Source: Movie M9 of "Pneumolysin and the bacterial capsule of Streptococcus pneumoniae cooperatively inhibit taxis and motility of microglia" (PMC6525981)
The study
The authors expose mouse microglia, in acute brain slices, mixed glial cultures and pure cultures, to lysates of Streptococcus pneumoniae, and test what two bacterial factors, the capsule and the toxin pneumolysin, do to the cells' behaviour.

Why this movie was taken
It belongs to a set on primary microglia isolated from newborn C57BL/6 mouse cortex (over 98% pure), filmed without astrocytes after mock treatment or different lysates. Here the lysate comes from the ∆Cps mutant of strain D39, which lacks the capsule but still makes pneumolysin; lysates were used at the equivalent of 20 million CFU/ml in serum-free medium. Single panel, transmitted light, greyscale, no fluorescent marker. Frames are 30 s apart, 120 frames, so about 1 h; by the paper's convention time 0 is the first image after adding the lysate. No clock or scale bar is visible in the frames supplied; the objective for this movie is not clearly stated.

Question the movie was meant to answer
Do isolated microglia change their shape, membrane activity or position during exposure to this lysate, and if so how and when?

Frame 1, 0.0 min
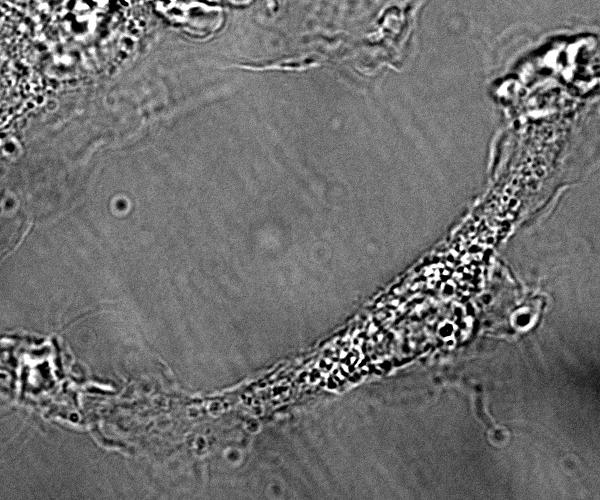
Microglia are the brain's resident macrophages. Their actin-driven protrusions survey the surroundings, ruffles gulp fluid and capture particles, and an endolysosomal system digests what is taken in. Here they have no astrocytes to signal to them, so any response should come from microglia themselves. The ∆Cps lysate offers bacterial wall fragments, proteins and DNA that innate receptors can sense, plus pneumolysin, which binds membrane cholesterol and can form pores. The test is whether this mixture, without capsule, stops surveillance, stimulates it, or injures the cells.

At this first image after lysate addition, the central microglia is spread and elongated, with a thick body tapering into two arms. Its body is packed with refractile granules, probably lysosomes, endosomes and lipid droplets, which largely hide the nucleus. The arms end in thick, folded membrane, one at each end if both belong to this cell, which suggests ruffling lamellae, though a still cannot show movement. A thin veil on its flank reaches a round, refractile body, possibly a vacuole or a particle being captured. A second granular cell lies nearby with a thin, spread margin. The central cell shows no obvious swelling, blebbing or rounding, so its outline appears intact at the start.

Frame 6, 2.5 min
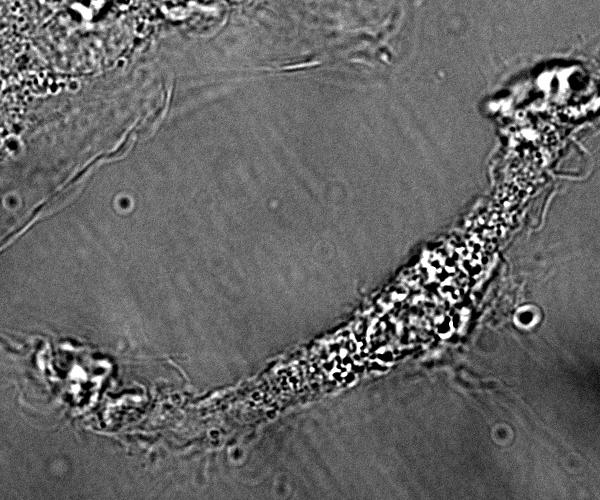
The microglia keeps remodelling its membrane and is already drawing in both ends, so the lysate has not frozen its actin machinery. The folded membrane of the left-hand arm travels steadily toward the cell body, by about a twelfth of the visible cell length, leaving a faint thin margin outside it. The opposite ruffle reshapes and also moves inward, a little over half as far. This fits ruffles carried in by actin retrograde flow, or early withdrawal of both ends. Macrophage ruffles can close into macropinosomes, but I see no clear closure here.

In the right-hand arm, refractile granules spread outward toward the ruffle. Vesicles are probably being carried there on microtubules, perhaps with cytoplasmic flow. Thin threads beside this arm become clearer and look like retraction fibres. The flank veil also draws back, leaving the round body behind, so it is more likely an external particle than a vacuole.

The neighbouring cell's margin sharpens into a folded edge. The main cell body has not migrated, swelled or blebbed. Mock-treated microglia in the companion movie also ruffle actively, so membrane activity alone cannot be credited to the lysate.

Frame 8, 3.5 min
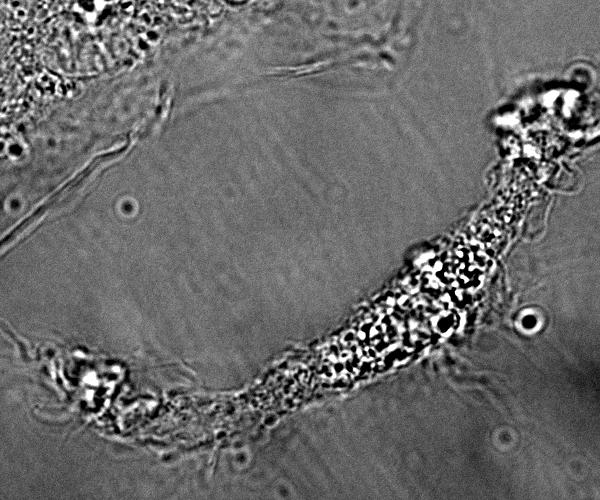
Both arms of the microglia keep shortening toward the body, so the cell is drawing in its ends while its membrane stays active. The folded membrane of the left-hand arm moves further inward, leaving a thin strand outside that looks like a retraction fibre. The opposite ruffle, which had lagged behind, now comes in at least as fast. Actomyosin contraction with loosening adhesions could do this, although retrograde flow could also carry the folds. The threads beside its neck bend from angular to looped shapes, as if tension on them is falling.

Refractile granules thin out at the base of the left arm and crowd into the body, probably carried by cytoplasmic flow or motors. A small bulge appears on the body's flank by 3.0 min and persists, either a local ruffle or a first bleb. A round profile beside the right-hand ruffle appears only at 3.5 min and could be a bleb or a drifting particle. I see no general swelling to suggest widespread pore damage.

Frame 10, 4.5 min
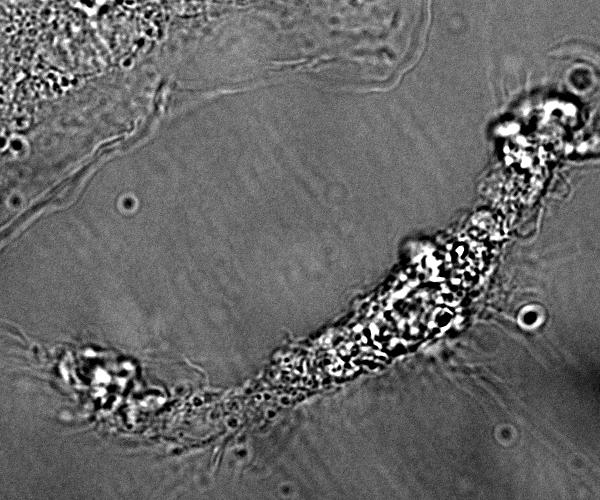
The microglia keeps withdrawing its ends while redistributing its contents, so it remains contractile with no sign of general swelling. Both folded tips move a little further inward, and fine fibres now radiate outside the right-hand ruffle, as expected when an edge retreats from points still adhering. The round profile beside that ruffle stays put and sharpens, making a particle or left-behind vesicle more likely than a bleb.

Granules that crowded the body now also reach the base of the left arm, so their earlier inward shift was not one-way. A less granular oval appears mid-body, probably the nucleus being uncovered. The flank bulge enlarges and looks smooth, which favours a bleb, where local pressure lifts membrane off the cortex; one bulge does not show pore injury. The right neck also widens.

Meanwhile the neighbour's thin margin becomes distinct beyond its older folds, perhaps a spreading lamella or an edge thickening. Retraction is therefore not shown to be common to both cells.

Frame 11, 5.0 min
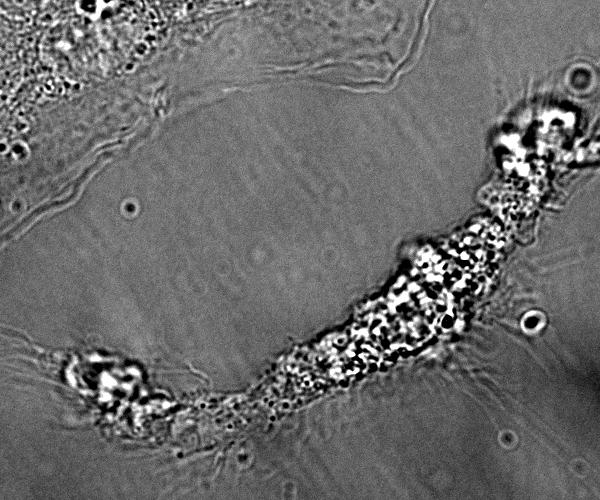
The microglia is now reworking its surface mainly at the neck below the right-hand ruffle, probably as contraction pushes cytoplasm against a locally weak cortex. A faint swelling there becomes a smooth-edged lobe containing a few granules, which could be a bleb or a small spreading lamella. On the other side of the neck, the looped threads now lie against the cell as a rounded margin, so at least part of them may be loose membrane edge rather than the retraction fibres I suggested.

The older flank bulge flattens somewhat. Blebs in other cells retract once actin and myosin rebuild beneath them, and this would fit, though a collapsing ruffle could look similar.

Coarse granules now hide the oval I took for the nucleus; a focus shift probably contributes. Both ends keep moving inward at nearly the pace of the preceding minute, measured against particles fixed to the glass, so withdrawal continues beneath this surface activity. The cell shows no general swelling.

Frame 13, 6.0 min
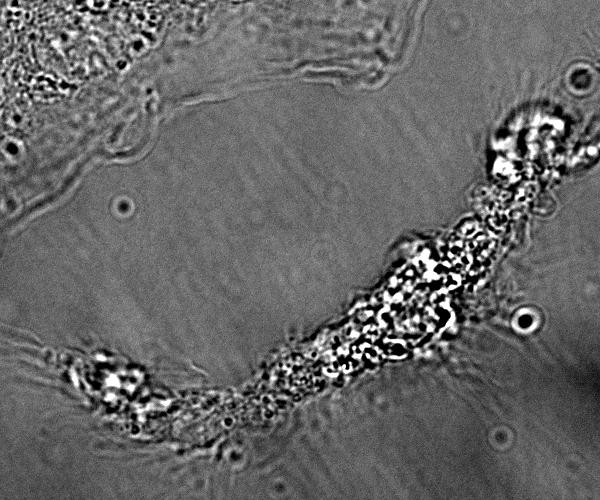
The microglia is now pushing membrane out at several places along its body and neck, while both arms keep withdrawing. The flank bulge, which had flattened, widens again into a smooth dome, so its earlier shrinkage was not final. A small protrusion on the neck rounds into a clear-edged loop, opposite the granule-containing lobe that persists. Contractile pressure could be lifting membrane off weak cortex as blebs, but actin-built lamellae would look similar here. These changes remain local, without general swelling, so they do not establish pore injury.

The left tip continues inward at about the pace of the preceding minutes, and the right ruffle comes in slightly more slowly. The round body near the flank keeps its position relative to a distant particle, so it is fixed to the glass and not carried by the cell, which supports its being external.

The neighbour sends out a rounded lobe from its thin margin and thickens its folds nearby. Local spreading there is now more convincing, so both cells are remodelling their edges.

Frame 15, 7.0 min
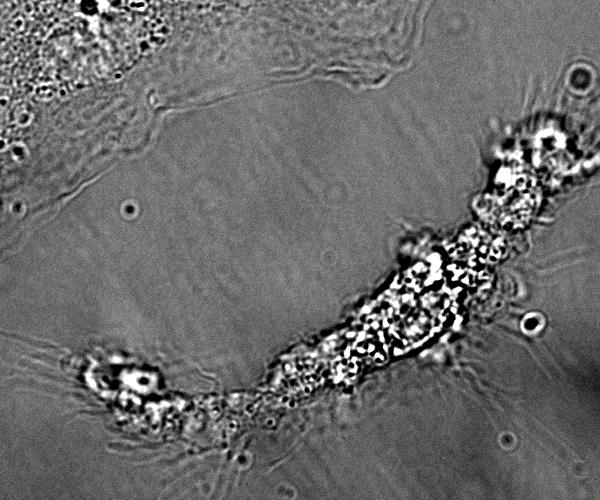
The microglia keeps pulling in both arms at a steady pace while its surface bulges. The left tip rounds up as it moves inward. Fibres remain outside both ends, as expected when actomyosin contraction draws a cell away from lingering adhesions. A slight focus change probably makes some of them clearer.

Granular cytoplasm gathers into a swollen segment of the right neck, with a narrower waist toward the body, while the connection to the left tip looks thinner. Contraction probably squeezes contents into such pockets.

The surface also turns over quickly. The clear loop on the neck shrinks by 6.5 min and is gone by 7.0 min, while the flank dome becomes ragged and spiky. That weakens my bleb reading and favours a ruffle, although a retracting bleb can also crumple. Nested folds appear on the opposite flank near the external round body, probably a new ruffle; no capture is visible.

The neighbour's rounded lobe flattens into its margin, so its spreading was transient. Neither cell shows general swelling.

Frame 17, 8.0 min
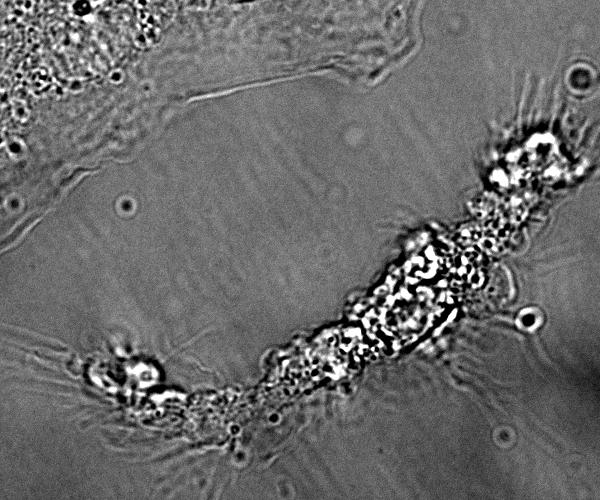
The microglia keeps pulling in both ends by similar amounts while its contents spread along the neck. The right-hand ruffle moves inward and its outer projection shortens, so the fibres outside it lengthen, as expected of contraction against lingering adhesions. The granular pocket below it flattens and its waist largely disappears, so that swelling was a temporary packing of cytoplasm. The left tip withdraws as far and forms a smooth, rounded refractile bulge, perhaps a bleb or closing ruffle.

Surface turnover continues unevenly. The ragged flank dome subsides into the outline, while the folds opposite it resolve into one crescent-rimmed, nearly clear fan, probably a small actin-rich lamella. A fine thread runs toward the nearby round body, which stays fixed to the glass, so tethering or capture is not shown.

The neighbour loses a notch in its margin, leaving a straighter edge, as if under tension, while folds sharpen elsewhere along it, perhaps partly through focus. Neither cell shows general swelling or lysis.

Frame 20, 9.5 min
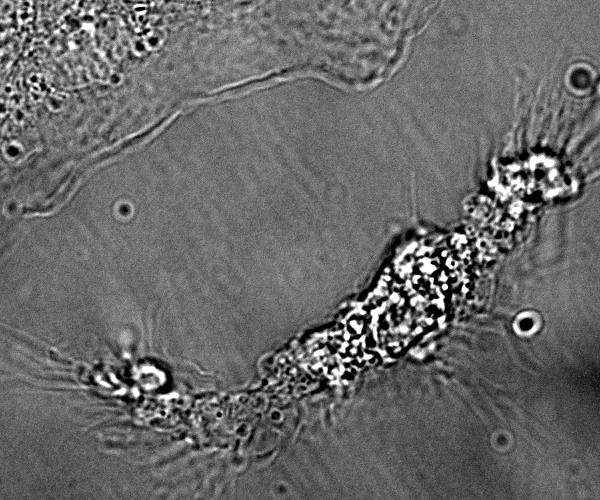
The microglia keeps contracting from both ends and drawing in loose membrane, so its outline becomes more compact. The right-hand ruffle moves inward well beyond the general drift and shrinks from thick folds into a granular cap. Straighter, longer fibres remain outside it, probably adhesions under tension. The left tip retracts less; its rounded bulge persists, while the bright fold below it flattens into granular cytoplasm.

The clear fan proved short-lived: its crescent rim moves back between 8.0 and 9.0 min, and by 9.5 min it has merged into the granular margin, like a lamella collapsing once actin growth stops. The opposite flank is now smooth, except for a thin thread that swings upright. A thread near the left tip swings similarly, so these probably have free ends, as filopodia or released fibres.

The neighbour's straight edge becomes a continuous folded rim. One corner extends slightly while the opposite end appears to withdraw, so its remodelling is local. Neither cell shows general swelling or lysis.

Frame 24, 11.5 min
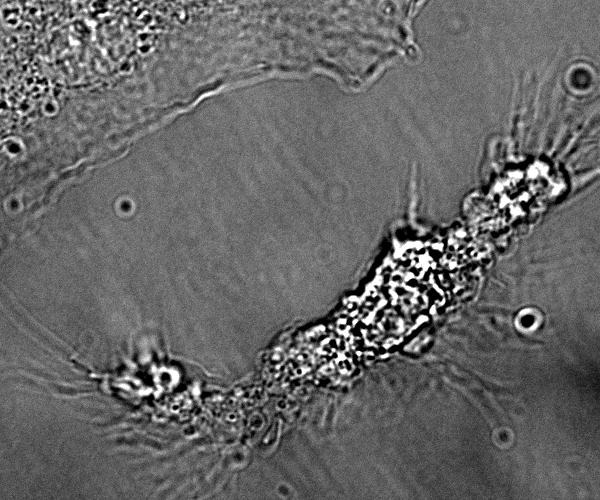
The microglia keeps contracting from both ends, somewhat faster at the left, and its surface bulges where contents are squeezed. The left tip moves inward, leaving straight fibres outside it, and granular cytoplasm thins between this tip and a more sharply shouldered body. The right-hand cap narrows and its outer edge comes in about two-thirds as far.

On the neck, an ill-defined granular lobe becomes a smooth dome by 10.5 min and persists, while the ragged patch on the flank facing the round body becomes a smooth pocket. Contractile pressure probably lifts these as blebs, although small ruffles remain possible. The upright thread thickens and sits on a peaked base, so a filopodium or membrane fold now seems likelier than a released fibre.

The neighbour flattens folds along one side and forms a sharper corner with concave edges, as expected of membrane under tension between adhesions. A faint margin continues past its other end, weakening my earlier reading of withdrawal there. Neither cell shows general swelling or lysis.

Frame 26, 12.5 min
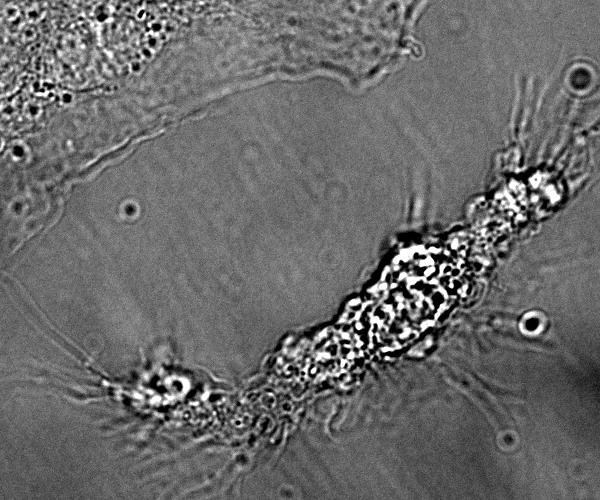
The microglia keeps contracting from both ends while cytoplasm shifts rapidly along the right-hand neck. The left tip moves inward, and a long straight fibre outside it becomes clear, consistent with a taut adhesion left behind. The right-hand cap comes in by a similar small amount and loses some of its thick folds. Its neck narrows at 12.0 min, then refills with granules by 12.5 min, so this waist is a brief squeeze.

The neck dome changes from a clear bulge to a lower one containing granules. That fits a bleb being refilled and reeled in by rebuilt cortex, though a ruffle could subside similarly. The flank pocket also flattens by 12.0 min. The upright thread blurs and appears doubled, probably because it rises off the glass out of focus, which favours a free protrusion.

The neighbour reshapes its lower margin into a distinct step without advancing it; its overall position is unchanged. Its edge is thus turning over in place rather than spreading. Neither cell shows general swelling or lysis.

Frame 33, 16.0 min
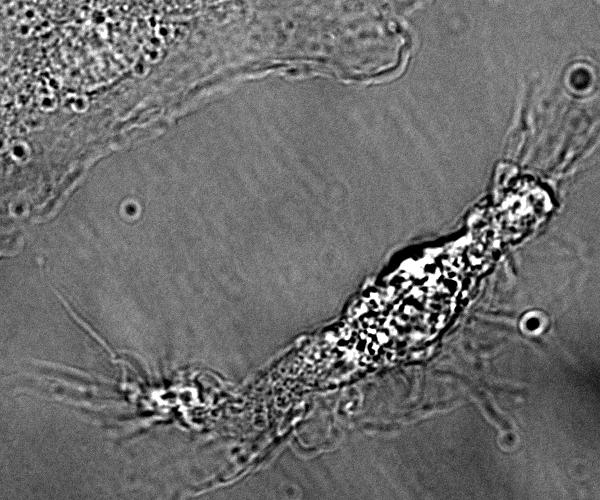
The microglia keeps contracting into a smoother spindle. The left tip moves inward while the loose particles hold still, and its folds shrink to a smaller refractile cluster. The right cap briefly squares off at 15.5 min, then rounds up slightly further in. The flank between them straightens, and its upright thread fades after 14.0 min and is gone by 15.0 min, so that protrusion was probably resorbed or folded down. A tense actomyosin cortex would explain both changes.

The long fibre outside the left tip, which reached toward the neighbour, now ends short with a fine free tip. Its far attachment has probably released. Beneath the left arm's base, a straight ridge and a looped thin sheet become distinct, either membrane left under tension or renewed spreading; focus may help reveal them.

The neighbour does the opposite at one corner: its sharp, notched edge rounds into a smooth lobe by 16.0 min, suggesting local protrusion or released tension. Neither cell shows general swelling or lysis.

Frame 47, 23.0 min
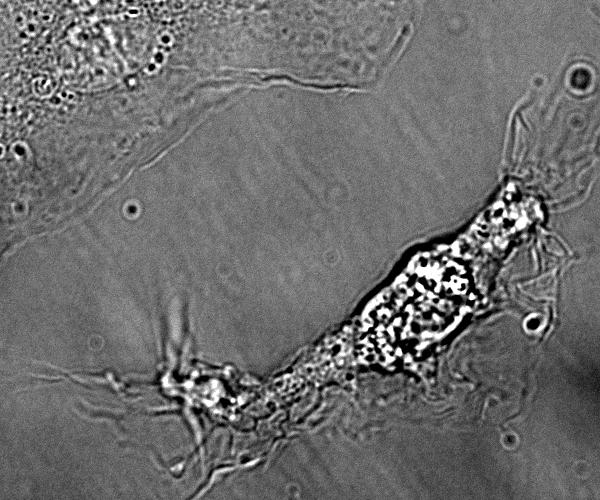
The microglia keeps contracting into a compact, granular oval. The left tip moves steadily inward while the loose particles stay still, its arm thins, and granules concentrate in a body now sharply shouldered from it. The right cap retracts less and loses its rounded shape, merging into a tapered neck. Actomyosin tension probably drives this.

The fibres outside the right cap, straight at 16.0 min, turn wavy and looped, so many have probably lost tension. Below the cap, faint blurred arcs sharpen into a curved fibre by 17.5 min, as if a slack fibre settles into the focal plane. It becomes an angular network reaching the round body, which stays put; capture is not shown. The long left fibre swings upright and shortens, supporting a released far end. The looped sheet under the left arm crumples, so collapsing membrane now seems likelier than renewed spreading.

The neighbour's rounded lobe flattens by 17.0 min, but its lower margin advances as a thin lamella. Contraction is therefore not shared, and neither cell shows general swelling or lysis.

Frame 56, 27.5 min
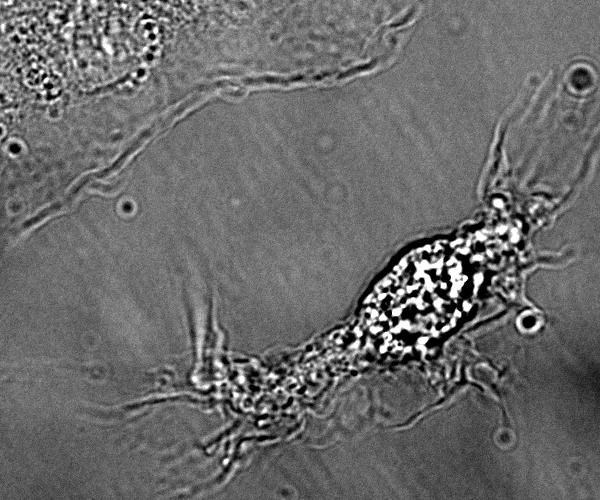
The microglia keeps drawing in both ends, so its body is a shorter oval with coarse, crowded granules; rounding and focus probably add to their contrast. The left tip moves inward throughout, well beyond the small drift of loose particles. Its refractile cluster disperses from about 26.0 min as granules fill the shortened arm into a broad foot, probably because contraction shortens the arm faster than its contents can leave. The upright protrusion travels in with the tip, supporting a free far end.

The right cap withdraws more slowly until about 25.0 min, then loses its smooth outline by 27.0 min and frays into small granular tufts among fibres, perhaps where adhesions tear unevenly. The network near the round body collapses to a few strands, one apparently reaching it. The body stays put, so contact is plausible but capture is not shown.

The neighbour shifts folds along its margin, building a thick, nearly continuous rim by 27.5 min without clear net advance; its pointed corner rounds. This looks like ruffling. Neither cell shows general swelling or lysis.

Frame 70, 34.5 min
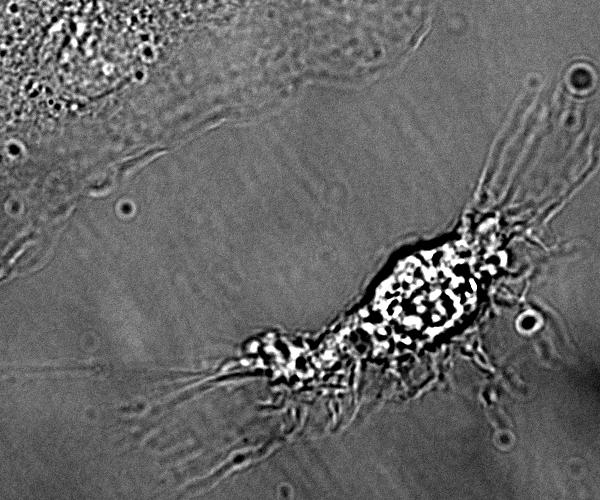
The microglia keeps hauling in its left end while gathering slack membrane onto its shrinking surface. The left tip moves well inward against stationary particles, leaving a fan of fibres. Two free protrusions stand there side by side. The blurred one collapses into a small knob by 29.5 min; the sharper one leans over by 30.0 min, shortens, and has merged into a refractile knob by 32.5 min. They were probably pulled in or folded down as their actin support failed. The right end frays further and withdraws less; its outer fibres straighten again, suggesting renewed tension.

Beneath the body, the thin sheet shows clear windows between threads at 30.0 min, then collapses into short tufts. A thread reaching the lower round particle becomes beaded, perhaps from membrane pearling. A round compartment appears near the left arm's base by 32.5 min, first ring-like and then dark. It could be a vacuole, its contrast varying with focus. No capture is evident.

The neighbour's thick rim flattens as its margin advances, refolds at 32.0 min, then spreads thinly again: cyclic ruffling with net protrusion. Neither cell shows general swelling or lysis.

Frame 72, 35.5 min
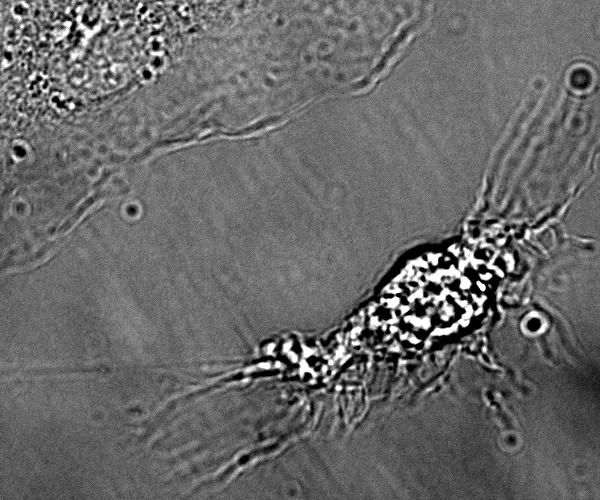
The microglia keeps reeling in its left end while its right end stays snagged on its adhesions. The left tip moves inward beyond a small drift shared by the particles, and granules pack its foot more tightly. The thick fibres outside it remain straight, as expected if actomyosin contraction pulls against anchored points. At the right end, the compact refractile knob flattens into a broad granular tuft joined to a thicker side fibre and a looped thread. Membrane and cytoplasm are probably being drawn unevenly toward the remaining adhesions.

The dark compartment near the left arm's base is sharp at 35.0 min and obscured at 35.5 min. It has already held its place for several minutes, so a vacuole briefly hidden by granules or focus is likelier than one that has emptied. The two round particles move with the drift, giving no sign of capture.

The neighbour refolds its thin margin into a sharp, nearly continuous rim, with slight advance along parts of its lower side. This extends its cyclic ruffling. Neither cell shows general swelling or lysis.

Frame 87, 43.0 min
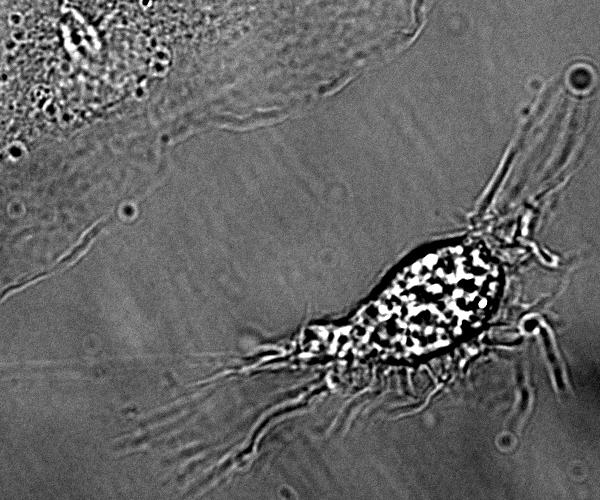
The microglia now draws most of its granular cytoplasm into a smoother, teardrop-shaped body, leaving both ends mainly as fibres. The right-hand granular tuft empties into the body by 39.0 min, so that end, long snagged, finally gives way. It leaves a kinked, thick stub among the fibres. The left foot moves inward throughout, well beyond the small particle drift, and packs into a short taper after 40.5 min. Sustained actomyosin contraction against lingering adhesions probably drives both. The underside now bears a comb of short fibres.

The dark compartment is back at 36.0 min, is clearest at 37.0–38.5 and 41.0–42.0 min, and moves only slightly inward with the shrinking arm base. One persistent vacuole, intermittently hidden by granules or focus, is now the likeliest reading; its contents are unknown. The upper round particle stays put but becomes joined to thicker fibres by 42.0 min; contact looks likely, uptake does not.

The neighbour cycles again, pulling its rim back by 40.5 min, then spreading until its lower margin reaches a loose particle. Neither cell shows general swelling or lysis.

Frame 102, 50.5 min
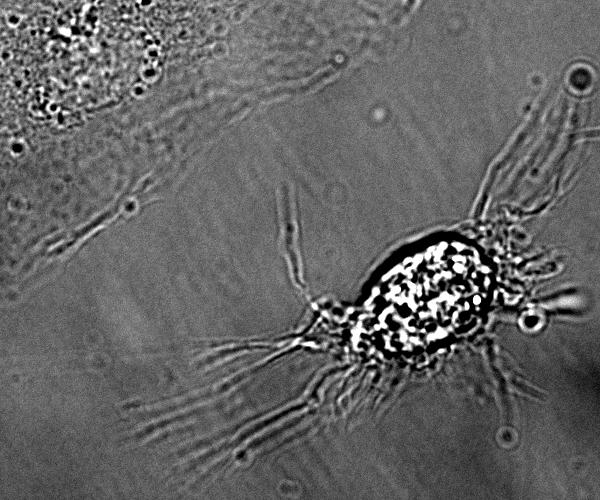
The microglia finishes pulling its left foot into the body, turning the teardrop into a compact oval. The foot bulges locally at 44.0 min, then shortens quickly until 48.0 min, leaving a small granular tuft and the fan of fibres. Continued actomyosin contraction probably drives this, and the thicker dark rim fits a body rounding up off the glass.

A long, thin protrusion rises at the left end from 46.0 min, where one of the fibres kinks. It is blurred at 46.5 min, sharp by 48.0 min, and straighter by 50.5 min. This origin and speed favour a released retraction fibre swinging up, although new tubular outgrowth is possible. On the right, a thick strand beside a refractile knob swings from beneath the cell to outward, so its far end is probably free. The kinked stub frays into tufts, while strands toward the lower particle branch.

The neighbour's margin thins, then refolds around the contacted particle without clear net advance or uptake. Neither cell lyses; rounding could mask modest swelling.

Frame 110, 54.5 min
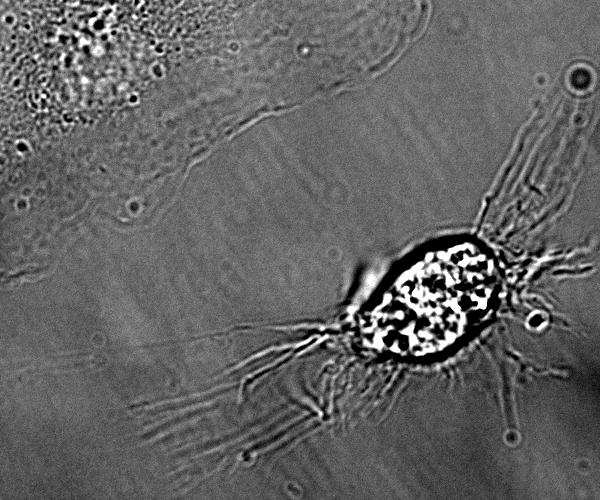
The microglia is clearing the last loose cytoplasm and membrane from its ends, leaving a smooth-rimmed oval held by fibres. The right granular tuft shrinks into the body by 53.0 min and the left one mostly by 54.0 min, probably through continued cortical contraction. The long left protrusion leans outward until 53.0 min, then is short, thick and blurred beside the body at 54.0 min and shorter still at 54.5 min. It probably tilts up off the glass, so foreshortening could account for much of its lost length, which favours a free-ended fibre.

Beneath the body, a fibre gathers into a refractile knot at 52.5–53.0 min, then forms a sharp V, as if one strand released and recoiled against a remaining adhesion. Larger dark compartments near the left pole may be vacuoles.

The neighbour advances its lamella past the stationary lower particle, while another near its upper margin moves inward. Retrograde surface flow could carry it; uptake is unproven. Neither cell lyses.

